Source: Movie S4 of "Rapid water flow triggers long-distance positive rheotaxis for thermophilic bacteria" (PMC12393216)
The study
The authors film Thermus thermophilus, a rod-shaped, non-flagellated bacterium from hot springs that moves on surfaces with type IV pili, in a heated flow chamber under the microscope, and test how single cells on glass behave in flowing water.

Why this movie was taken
It compares two nutrient conditions. Both panels show wild-type strain HB8 at 70°C on the glass surface of the chamber, by dark-field microscopy (cells appear bright on black; no fluorescent marker). Upper panel: nutrient-free buffer. Lower panel: growth medium (labelled nutrient-rich). Flow is off at first and is applied from the right side at 1 min, at about 40 µm/s near the glass; blue arrows and the label "Flow on" mark it, and the arrows point in the flow direction (right to left). The printed clock runs from 00:00 to 04:00 (min:s), over 241 frames, about 1 s apart. Scale bars 30 µm.

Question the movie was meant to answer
How do the cells' movement and orientation on the surface compare before and during flow, and does this depend on whether nutrients are present?

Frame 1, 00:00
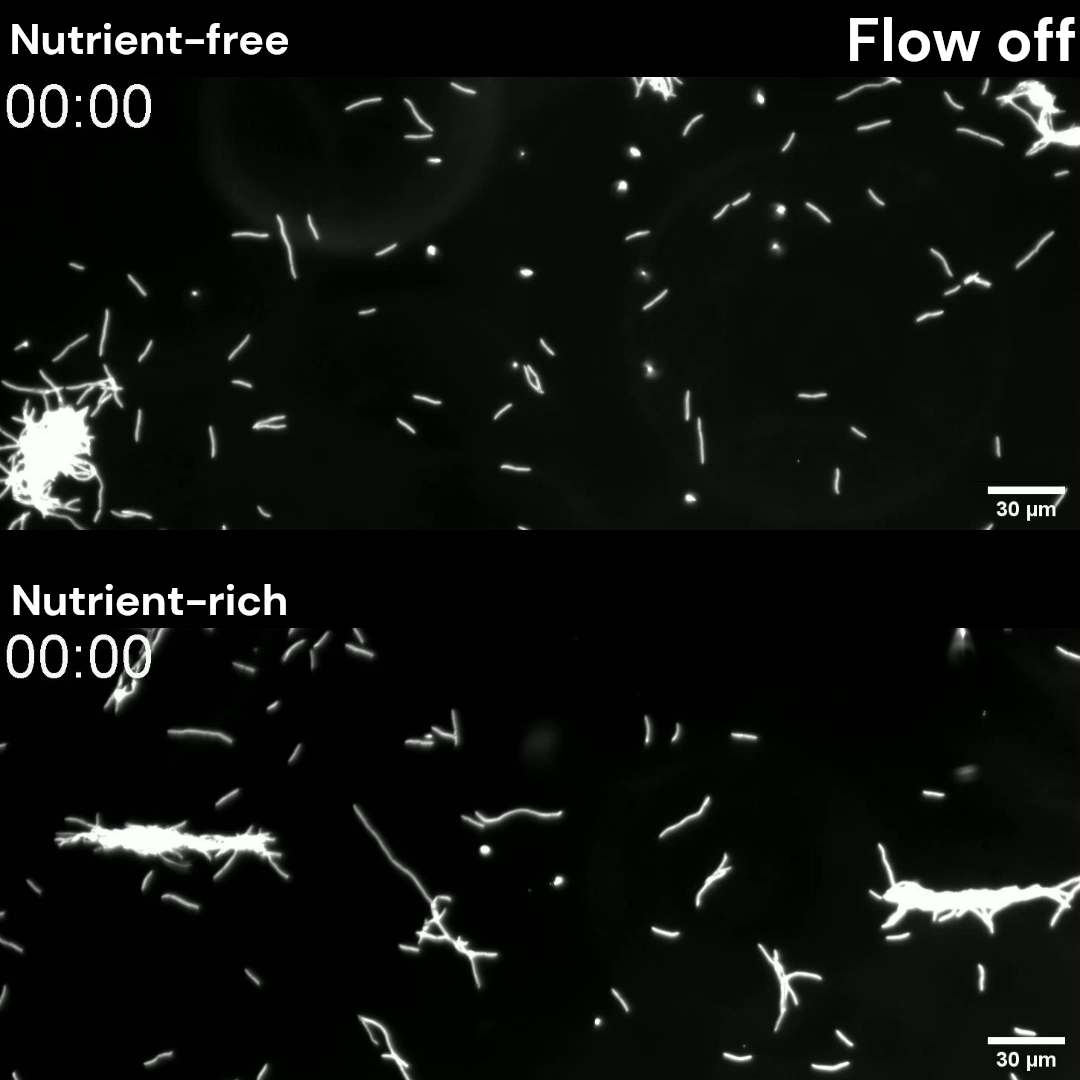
Thermus thermophilus cells lie on hot glass before flow is switched on, with no shared heading. Each cell is a rigid rod without flagella, so its surface movement depends on type IV pili. In this and other twitching bacteria, ATP-driven motors extend these filaments, the tips stick to the surface, and retraction hauls the cell toward the anchor point. Pili are known to sit at the poles, so which pole is pulling should set the direction of travel, and pili active at both poles would allow reversals or a tug-of-war.

Flow will add drag, which could peel cells off, swing them about a pole-anchored end, or bias the direction they pull. Comparing buffer with medium tests whether any response needs nutrients.

Single rods in both panels point in many directions, as expected with no directional cue. Most lie flat, about 5–15 µm long, and the longer ones are probably undivided cells or short chains. Short bright spots make up about a quarter of the separate bodies in buffer, but only a handful in medium; they may be cells standing on one pole. Both populations also contain tangled clumps, held together by cell–cell adhesion. The two largest in medium stretch along the future flow axis, perhaps a relic of earlier flow during loading. One frame cannot show who is moving.

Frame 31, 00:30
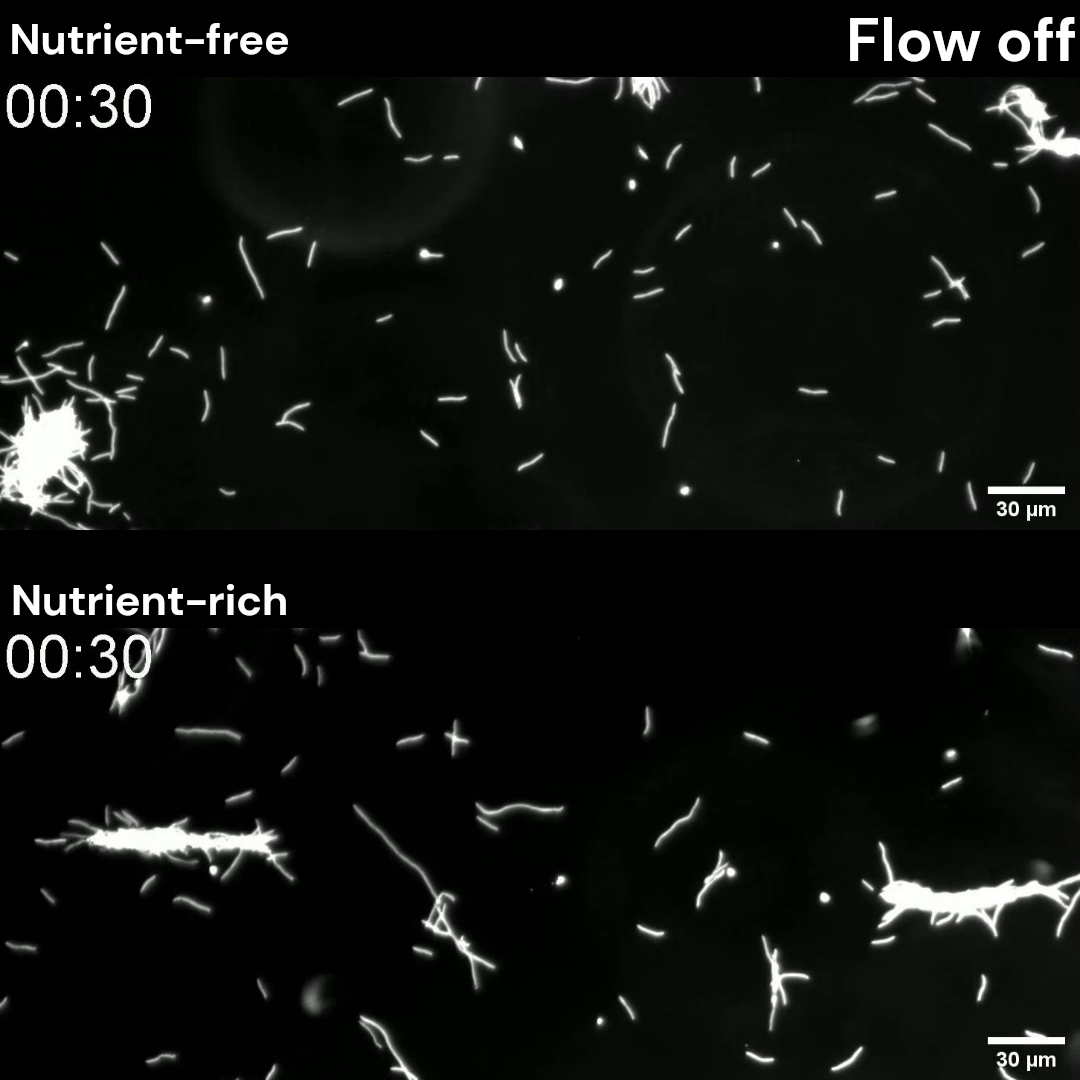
Before flow is switched on, the cells are already crawling, each on its own course. In buffer, rods shift by a median of about 10 µm in 30 s, many at up to half a micrometre per second. One long rod moves sideways while turning, as its neighbour slides past the other way. Pilus retraction is the likely motor, since passive drift would carry neighbours together. With no nutrients supplied, stored energy probably powers it. Even so, rods lying across the future flow axis tend to slide side-on toward its downstream side, at about 0.2 µm/s on average.

Rods in medium also crawl, but only about half as far, a median of about 5 µm. Loose spots and blurred bodies pass there within seconds, all toward the future downstream side at roughly 2–10 µm/s. They are probably unattached cells, and they show that the liquid in medium is not fully still. A similar residual creep could explain the side-on drift in buffer, though no loose bodies show it there.

In buffer, a compact spot gives way to a lying rod near the end, and another seems to travel without lengthening. This supports upright cells that can tip down or walk.

The large clumps stay put, but in buffer the fringe rods fan out, so adhesion there is reversible.

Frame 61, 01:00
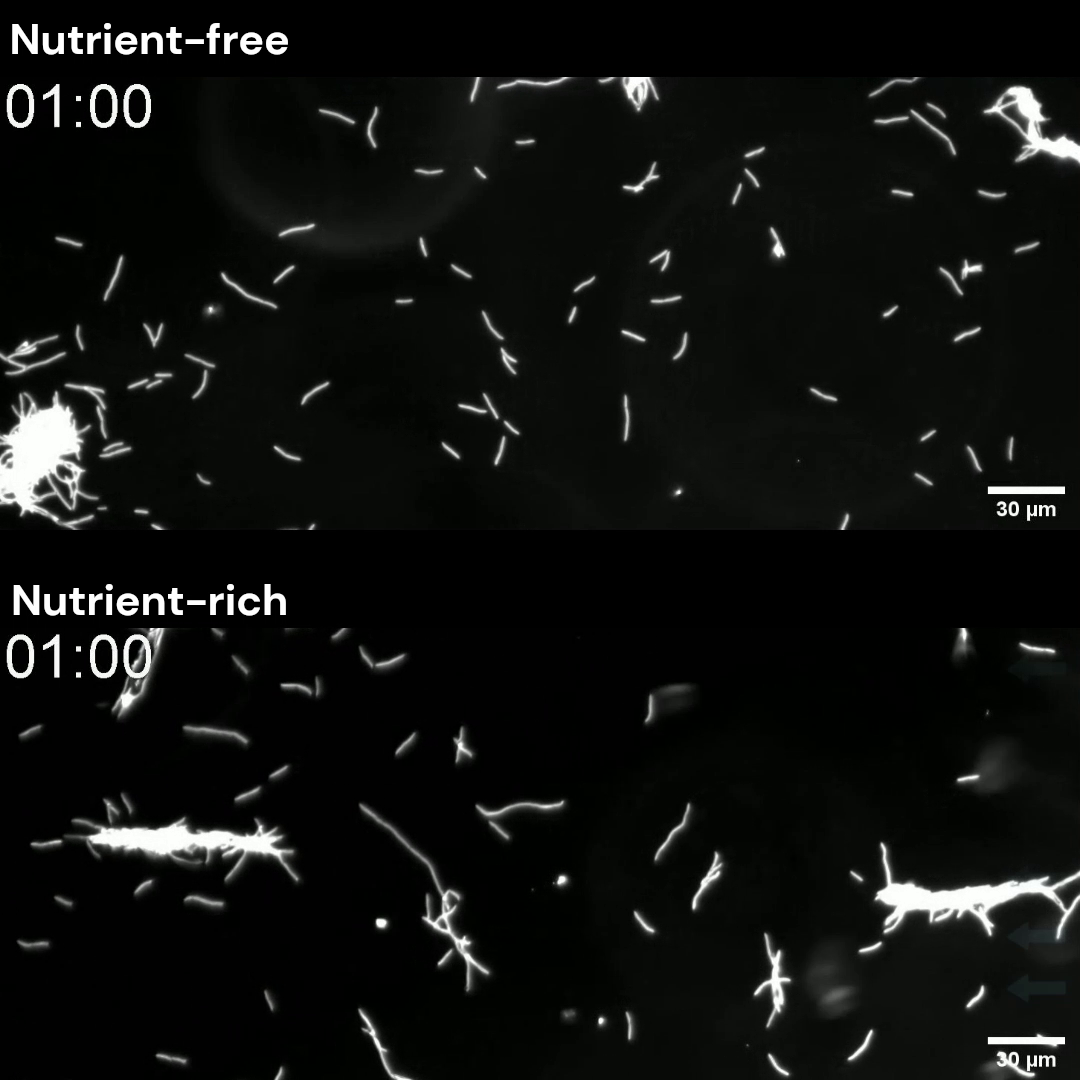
Up to the moment flow starts, the population as a whole has no shared heading: similar numbers of buffer cells gain ground each way along the coming flow axis. Rods lying across that axis still drift slightly toward its downstream side, at about 0.1–0.25 µm/s, so this baseline is nearly, but not perfectly, undirected. Two rods that touched at an angle part and end up 10–12 µm away in different directions, and the roughly 24 µm long rod swings through about 40° without changing length. Pili pulling unevenly at its ends could produce that turn.

Buffer cells also switch posture. Short bright bodies fall from about ten at 00:30 to about five, with lying rods at or near several of those places, so the upright share changes without any flow step. One dropped flat within about 5 s across the coming flow axis, so flow probably did not push it over. Another spot repeatedly brightens and dims in place, as expected of an upright cell wobbling on one attached pole.

In medium, many rods again cover only about 5 µm. Rods near the flow axis edge toward the future upstream side at about 0.1 µm/s on average, and a few go the opposite way; this is not a flow response. The clumps hold, and blurred bodies still drift past toward the future downstream side.

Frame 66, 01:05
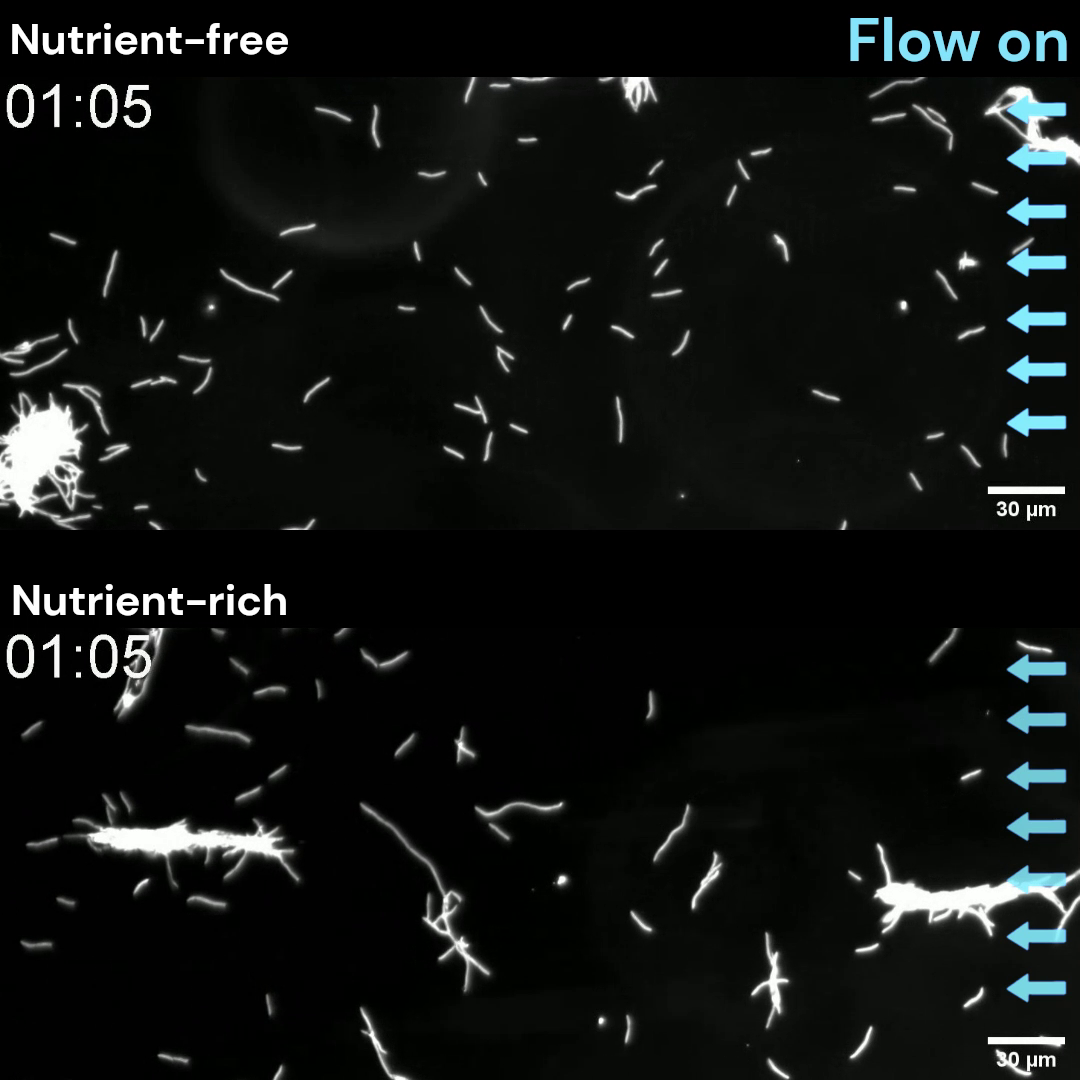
Flow sweeps away what was loose, but it neither strips the attached cells nor turns them to a common heading. In medium, the blurred bodies vanish within about a second, followed by faint streaks of material carried past. Two compact spots disappear with them, so those were probably unattached or weakly held, while two others stay and must be anchored. Nearly all lying rods and clumps hold, so adhesion, probably by pili and direct cell–glass contact, resists the drag. One rod in medium shifts about 10 µm downstream, perhaps a slip.

In buffer, a lying rod shortens to a bright spot by 01:03 and stays compact, shifting about 5 µm upstream: it has probably stood up on one pole despite the flow. Another spot briefly elongates along the flow axis, then dims to a faint point by 01:05. It dimmed the same way several times before flow, so it is probably a pole-anchored cell wobbling out of focus, not one that has detached. One rod swings nearly parallel to flow, but another turns more across it. Alignment is therefore not yet general, and five seconds is too short to judge a nutrient effect.

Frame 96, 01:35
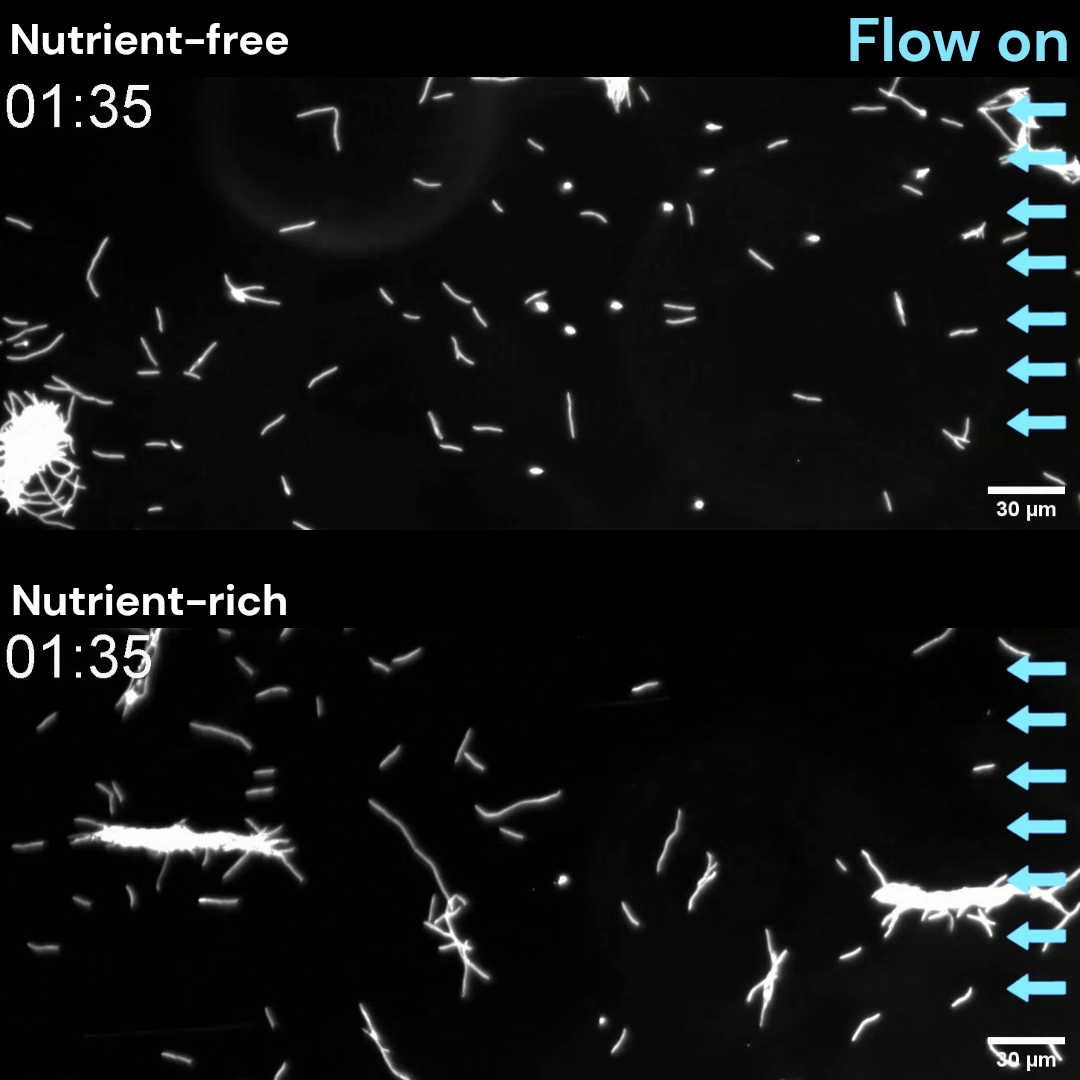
In buffer, flow first costs cells ground, and then many stand up against it. Over these 30 s more than half of the rods I can follow slip downstream and only about a fifth gain; rods lying across the flow lose up to 16–20 µm, side-on, as if drag outweighs their grip. Then compact bright spots rise from about five to a dozen, most appearing in the last 10 s. Several dim rods about 9 µm long turn into bright bodies only 6–7 µm long, as expected if one end lifts off the glass. One rod separates from its partner, lines up with the current, crawls about 13 µm upstream, then becomes a spot. Detached cells would be gone at 40 µm/s, so these must be anchored, probably by pili at one pole.

Upright cells also walk: one moves about 8 µm upstream in 25 s, roughly 0.3 µm/s.

In medium, most rods stay flat, with mixed shifts of about 5 µm; a few turn closer to the flow axis, and only the same two spots persist. This fits upright posture being typical of nutrient-poor conditions in this species (PMC12024867). Typical single rods are no longer in medium than in buffer, so length does not obviously explain the difference, though the medium cells are more clumped and moved more slowly from the start.

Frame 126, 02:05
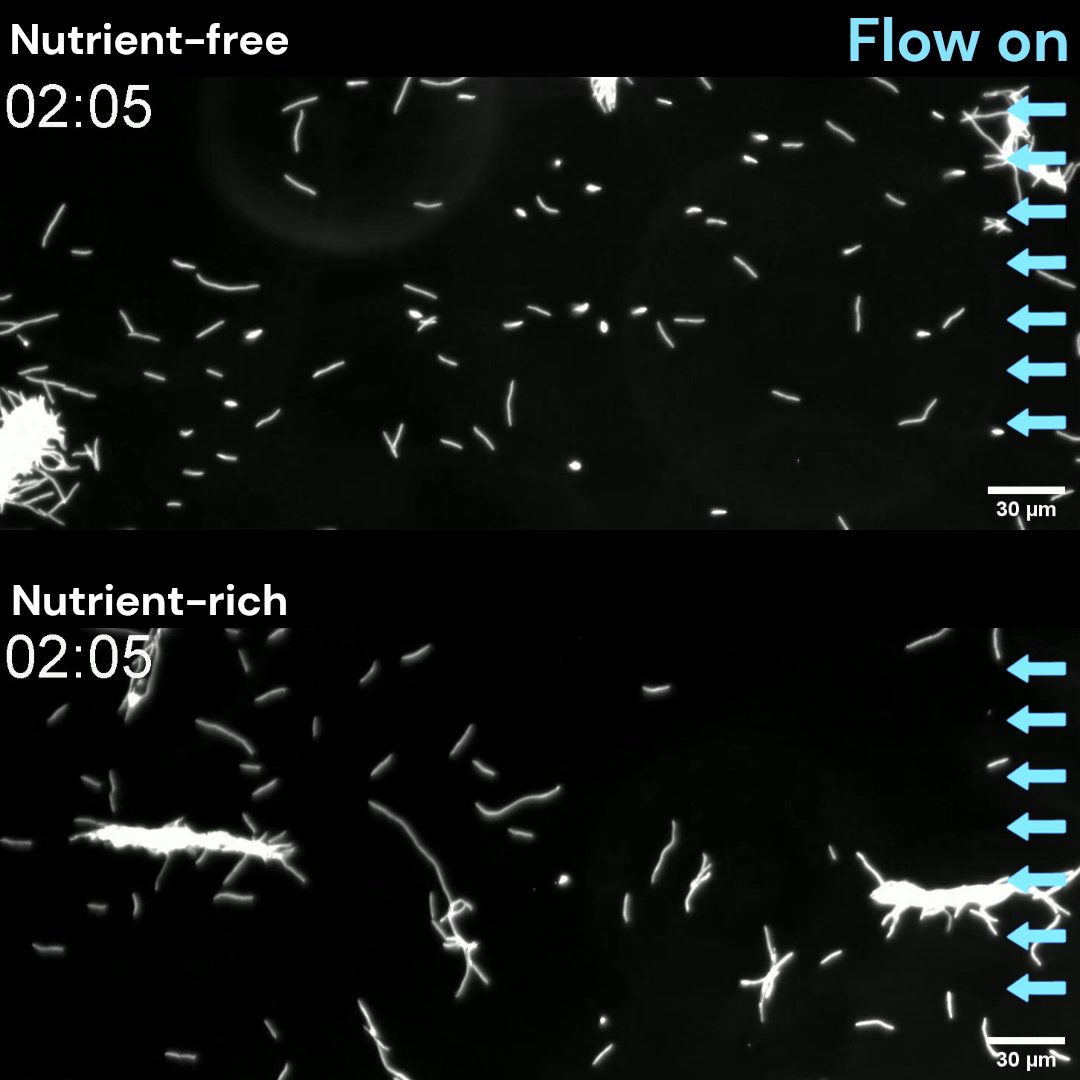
In buffer, the upright cells are now walking upstream together. About twenty I can follow each advance 8–18 µm against the current in 30 s, roughly 0.3–0.6 µm/s. Drag cannot push cells upstream, so this is active pulling, most likely by retracting pili. Many spots look slightly drawn out along the flow axis, and they waggle as they go, as expected if drag tilts each cell about its anchored pole. That tilt would probably keep the pilus-bearing pole facing upstream, turning undirected crawling into directed walking.

Longer rods, mostly oblique or across the flow, still lose ground: seven slip about 14–24 µm downstream, probably because they catch more drag. A small tangle loosens, and one of its cells shortens into a bright, probably upright, body, so standing is still spreading.

In medium, rods remain flat and make mixed shifts, mostly 1–7 µm, without a common heading. The two persistent spots there have not moved, so they may be stuck cells or debris rather than walkers. The contrast fits a nutrient effect, though one field per condition cannot establish it.

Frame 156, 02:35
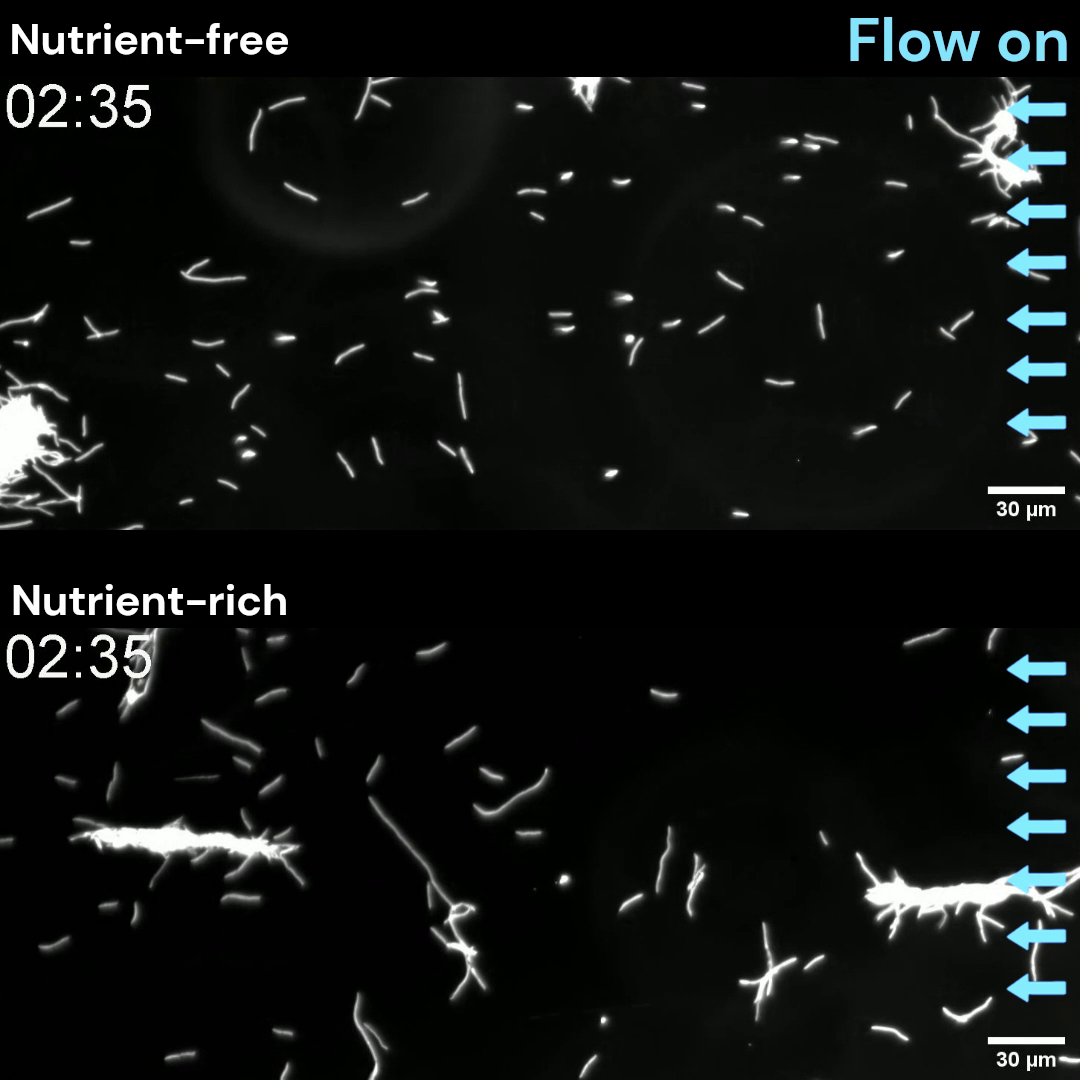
In buffer, the cells sustain their upstream walk. Many upright cells and short, flow-aligned rods each gain another 8–18 µm against the current, about 0.3–0.6 µm/s, the same pace as before, so this is not a brief reaction to flow onset. Several walkers now look drawn out, with a blurred downstream end. This fits a free end swept out of focus while the upstream pole holds and pulls, probably through repeated pilus attachment and retraction.

Lying across the flow remains costly: such rods slip about 11–19 µm downstream. Cells can still change state. A touching pair separates, and one partner briefly becomes a compact bright body, then lengthens again as it tips down. One walker runs into a lying rod and stalls there, so contact can interrupt the march.

In medium, rods shift a median of only about 3–4 µm, some upstream and some downstream, and the two compact spots remain fixed. Those cells still move, but only about a third as far as cells in buffer, so both the shared upstream bias and part of the motility are missing there.

